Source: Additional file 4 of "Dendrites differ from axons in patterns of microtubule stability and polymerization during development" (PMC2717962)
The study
The authors culture hippocampal neurons from embryonic day 18 rats and compare microtubule stability (by immunostaining) and microtubule polymerization (by live imaging) in axons and dendrites at different ages in culture.

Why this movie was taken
It is an example of a mature neuron from the live-imaging series, showing the dendritic arbor of a living cell after 15 days in vitro. The neuron expresses EB1-GFP (single channel, shown in grey). EB1 binds the plus-ends of growing microtubules, so a growing end can appear as a small bright moving spot ('comet') over diffuse background fluorescence; its direction of travel reports the direction of polymerization. No drug treatment is mentioned. One panel: right is anterograde (away from the cell body), left is retrograde (toward the cell body). Widefield fluorescence, 40x or 63x objective, one focal plane, 34.5-36 °C. The file has 16 frames; the frame interval for this movie is not stated (the methods give exposures of about 0.6-1 s for the series), and no clock or scale bar is visible.

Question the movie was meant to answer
In a mature dendritic arbor, is microtubule polymerization detectable, where does it occur, and in which direction or directions does it run?

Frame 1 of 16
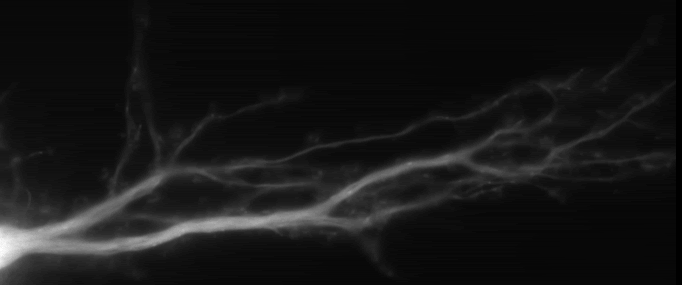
This hippocampal neuron, 15 days in culture, has built a branched dendritic arbor. Two thick dendrites leave the soma and taper as they divide into fine distal branches, while faint stubs and blobs along the shafts are probably spines or filopodia, some out of focus. Microtubules run through these shafts as overlapping polymers, giving support and serving as tracks for kinesin and dynein.

A microtubule grows by adding GTP-tubulin at its plus-end. EB1 binds this young end briefly and loses its site as the lattice matures, so EB1-GFP forms a comet only while the end is growing. In other work, mammalian dendrites contain microtubules of both orientations, unlike the largely plus-end-out axon. Comets here could therefore run both ways, and the movie tests whether a mature arbor still polymerizes microtubules, where, and in which directions.

At the start, EB1-GFP fills the soma and thick dendrites diffusely, mostly as unbound protein and perhaps some lattice-bound; their greater depth adds widefield haze that could hide comets. Small bright spots or short streaks stand out in thin processes, including one near the soma and one beside the ascending branch. These are candidate growing ends, but one frame cannot establish growth or direction.

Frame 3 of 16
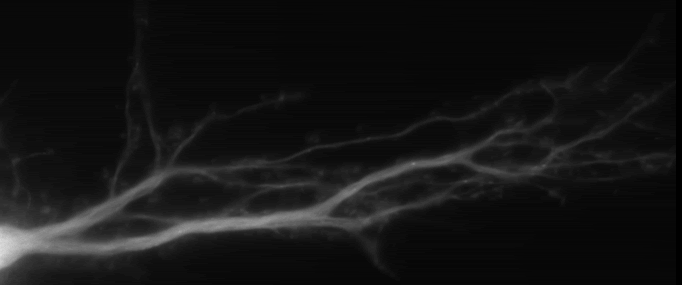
Several microtubule plus-ends are already growing along this arbor, mostly away from the soma, while the arbor keeps its shape. EB1-GFP spots take small steps along the shafts, as expected if individual ends add tubulin inside a stable dendritic scaffold. In the thin process near the soma the spot dims at frame 2 but is not lost, and by frame 3 it lies farther out, close to the process's bulbous end. A spot within the ascending branch also moves outward in both steps, and one where fine distal branches meet does so between frames 2 and 3. The streak beside the ascending branch lasts through frame 2 and then fades nearly in place, so that end probably stopped growing or left focus.

In the thick shaft just before the distal fork, a spot that dims at frame 2 is bright and farther out at frame 3, so the haze noted earlier does not hide every end. In the proximal lower dendrite, one spot steps toward the soma across frames 1-3, the first hint of growth in the opposite sense. A spot near the tip of a short upper branch brightens without moving. Each path is still only two or three positions long, so individual directions are tentative.

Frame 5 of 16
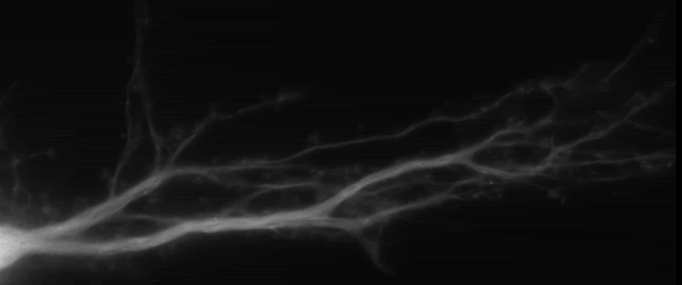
Microtubule ends grow in both directions in the lower dendrite. Halfway along its lower edge, next to a small protrusion, EB1-GFP brightens into a short streak at frame 4, and by frame 5 two spots stand in its place, one nearer the soma and one farther out. Two ends of opposite polarity probably passed each other there or started from the same site. In the proximal lower dendrite, the spot that was moving somaward is slightly closer to the soma again by frame 5, so it now has a path five frames long. Both cases fit microtubules with plus-ends pointing toward the soma lying beside others pointing away.

Elsewhere the growth seen is outward. The spot before the distal fork dims after frame 4 but keeps stepping toward the fork. In the thin process near the soma, the travelling end reaches the bulbous tip at frame 4 and fades by frame 5, so a microtubule has probably grown into this protrusion and stopped. New candidate ends show in the thick upper dendrite, near the soma and farther along, and in a fine distal branch. The spot near the short upper branch's tip stays put, more like a local accumulation of EB1 than a travelling comet.

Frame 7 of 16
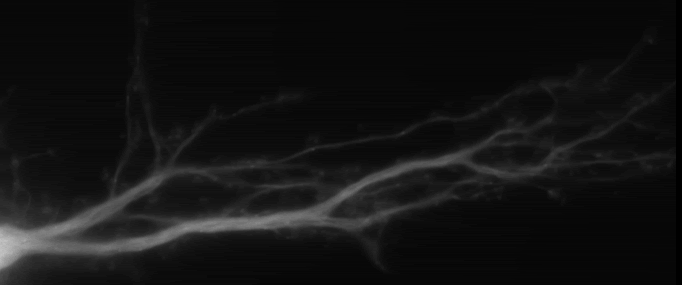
Two microtubule plus-ends grow away from the soma, one behind the other, in the proximal upper dendrite. The EB1-GFP spot seen near the soma at frame 5 moves outward at frames 6 and 7, dimming as it goes, while a second spot appears behind it at frame 6 and also steps outward by frame 7. Similar steps in the same sense make this a better reading than ends growing toward the soma.

In the lower dendrite both polarities continue. The two spots that separated at mid-shaft move farther apart, one toward the soma and one away, while the proximal spot keeps its somaward course. Another end between these two places also steps toward the soma through frames 5-7. In the ascending branch the outward-moving spot continues, and the end where distal branches meet lies farther out by frame 7. The spot in the fine distal branch stays nearly in place at frame 6 and then fades. By frame 7, EB1-GFP marks the base of a thin side branch off the upper dendrite, where one position cannot yet say whether growth runs in or out, and a bright end in the long thin branch that has stepped outward since frame 6. The arbor itself holds its shape.

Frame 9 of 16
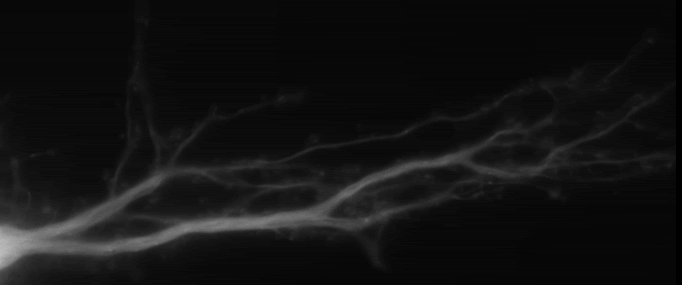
Microtubule ends continue along the same paths, so the growth episodes outlast one or two frames. In the proximal upper dendrite, the leading end takes one more step outward at frame 8 and is lost by frame 9; the weaker spot closer to the soma at frame 9 lies on the shaft's lower edge and is probably a separate end. In the long thin branch the bright end advances at both frames, and the end in the shaft before the distal fork does the same. At the side branch's base, EB1-GFP dims but shifts a little into the branch, which favours growth into it.

In the lower dendrite, the somaward ends slow: the one at mid-shaft moves at frame 8 and then stalls, and the proximal one barely advances. A bright spot in the proximal lower dendrite at frame 9 has come from nearer the soma, so it is an outward-growing end approaching the somaward one. A short streak brightens in the thin process near the soma, along the path an earlier end took. The bright spot near the base of the triangular side process has held the same place since frame 1, more like a local EB1 accumulation or a swelling of the dendrite than a growing end. Another distal spot also hardly moves between frames 8 and 9.

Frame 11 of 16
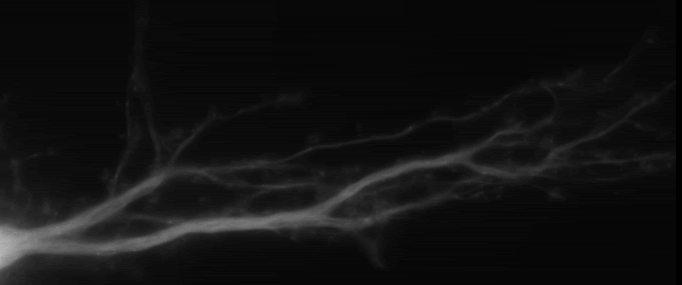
Ends of opposite polarity meet in the proximal lower dendrite. The EB1-GFP spot bright there at frame 9 advances outward and at frame 10 coincides with the end that has been moving somaward since the start; one spot remains at that place at frame 11. Nearer the soma, a second somaward end, faint at frame 9, moves closer to the soma at frames 10 and 11. Growth toward the soma is therefore a repeated feature of this dendrite, which must hold plus-end-in as well as plus-end-out microtubules if these spots mark growing ends.

Outward growth goes on in the other branches. In the long thin branch the bright end advances again at both frames, and closer to the soma another end sets out at frame 10 along the stretch that an earlier end had travelled. The spot in the fine process between the two dendrites, faint at frame 9, moves outward and brightens by frame 11, and the end at the base of the side branch moves a little farther into it. In the proximal upper dendrite, two spots lie near the old site at frame 11, probably renewed growth. The spot beside the triangular process still does not move.

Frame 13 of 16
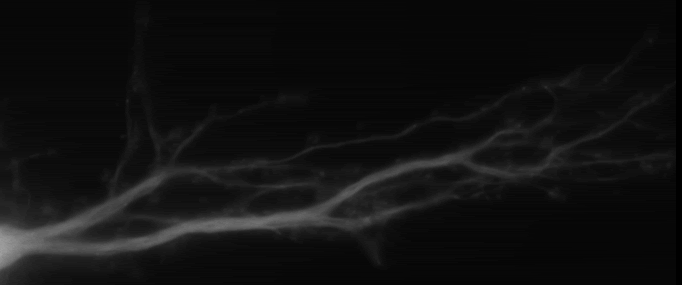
Microtubule plus-ends in several thin branches advance away from the soma and then stop growing or leave focus, while the one in the long thin branch grows on. Between frames 11 and 12, EB1-GFP spots edge outward in the long thin branch, the fine process between the dendrites, the thin process near the soma and the base of the side branch. The spot beside the triangular process stays put, so drift of the whole cell is not the cause. By frame 13 the last three have largely faded, probably because loss of the GTP-tubulin cap removed EB1's binding sites. The end in the long thin branch is still bright and has taken another step, in the same direction and at a similar pace as before, so its growth has now lasted through at least eight frames.

Farther out along the same branch, another spot shifts slightly distally at frame 13, and a candidate end climbs the thin branch that joins the ascending one. In the proximal upper dendrite, one of the two spots moves outward at frame 12 and is faint by frame 13. In the lower dendrite, the somaward end dims at frame 12 but can be seen again at frame 13 at nearly the same place, so it has slowed rather than reversed.

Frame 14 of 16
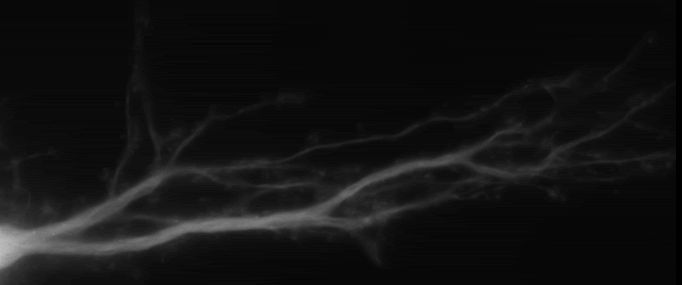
Microtubule ends grow outward where the upper dendrite leaves the soma. Two small EB1-GFP spots near opposite edges of the shaft are clearer than at frame 13, when both were already faintly present slightly nearer the soma. They are probably two plus-ends pointing away from the cell body, although one step each is weak evidence on its own. A third end, in the angle between the two dendrites, has moved outward by small steps since about frame 10 and does so again here.

The end climbing the thin branch beside the ascending one moves slightly farther out and remains visible. In the long thin branch, the travelling end dims but takes another small outward step, and the more distal spot is at most slightly farther out. The arbor keeps its shape. Overall brightness rises in this frame across the whole field, so the clearer spots are not by themselves a sign of more growth.

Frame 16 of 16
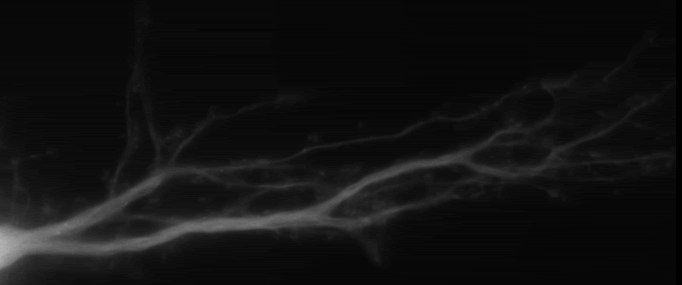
Microtubule plus-ends keep growing away from the soma at the base of the upper dendrite. The EB1-GFP spot on the shaft's lower edge moves outward at frame 15 and less at frame 16, as if its growth slowed. The spot on the opposite edge also edges outward while it fades. The brighter one farther out at frame 16 is a different end: it has been advancing in small steps since frame 11 and only brightens now. In the long thin branch, the travelling end is still moving outward at frame 16, and nearer the soma another end enters the stretch that two earlier ones had used. In the proximal lower dendrite, the somaward end moves closer to the soma again at frame 15.

Over the whole movie, this mature arbor polymerizes microtubules in thick shafts and fine branches while keeping its shape. Most ends that can be followed grow away from the soma, including all those followed in the upper dendrite and fine branches. A smaller number grow toward it, all of them in the lower dendrite, so that dendrite's growing microtubules have mixed polarity.

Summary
Microtubules give this dendritic arbor its internal support and its transport tracks, and many of their plus-ends keep growing even in this mature neuron. EB1-GFP binds an end only while it grows, so its travelling spots report growth episodes against diffuse protein in the shafts. The frame interval is unknown, so times are frame numbers.

Across frames 1-5, ends step outward in the ascending branch, the shaft before the distal fork and the thin process near the soma, while one end in the proximal lower dendrite moves toward the soma. At frames 4-8, two ends separate in opposite directions at mid-shaft in the lower dendrite, and a pair moves outward in the proximal upper dendrite. From frame 6 to 16, one end advances steadily outward in the long thin branch. At frames 9-11, outward and somaward ends meet in the proximal lower dendrite. At frames 13-16, several ends grow outward where the upper dendrite leaves the soma. The paths that can be followed last from about four to eleven frames, flickering in brightness on the way. The main branches keep their course, so individual ends turn over within a largely persistent array. The gradual dimming is probably photobleaching, although brightness jumps up at frame 14.

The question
The movie answers all three parts. Polymerization is detectable: EB1-GFP spots follow the same path over successive frames, far more often than they would if the frames were in random order. It occurs in both primary dendrites, including close to the soma, and in fine distal branches. It runs in both directions, mostly anterograde: roughly twenty ends can be followed away from the soma and about six toward it. The retrograde ones all lie in the lower dendrite (for example frames 1-11, 4-8 and 9-15), so mixed polarity is shown there. In the upper dendrite and thin branches only outward growth was found, which does not rule out rarer retrograde ends. An anterograde bias fits other work in rat hippocampal neurons, where dynamic dendritic microtubules are mostly plus-end-out and many stable ones are minus-end-out (PMC12718633). EB1 would not report stable microtubules that are not growing. Without a time scale, growth speed cannot be given.

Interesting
First, in the lower dendrite two ends leave the same place in opposite directions at frames 4-5. They may have crossed, or both may have started from one nucleation or rescue site; confidence that they diverge is high, confidence in the cause is low. Similarly, three ends in turn travel the same short stretch of the long thin branch (frames 2-8, 10-13, 15-16). Longer recordings, with γ-tubulin or CLASP depletion, could test for repeated starts from one site.

Second, in the thin process near the soma an end travels to the bulbous tip and fades there (frames 1-5), and another starts along the same path at frames 9-12. Microtubules may be entering a spine-like protrusion, as growing ends carrying EB3 do elsewhere (PMC8875759). I am fairly sure of the movement, not that this is a spine; a postsynaptic marker would tell.

Third, the bright spot beside the triangular process stays fixed through all 16 frames, so it is probably a swelling or EB1 accumulation rather than a growing end. A volume marker and low-dose nocodazole would separate these. The tip of that process recedes progressively, mostly by frame 9, even after allowing for the overall dimming. It may be a motile protrusion, but defocus could mimic this; confidence is moderate. Membrane and actin markers imaged in z-stacks would tell.

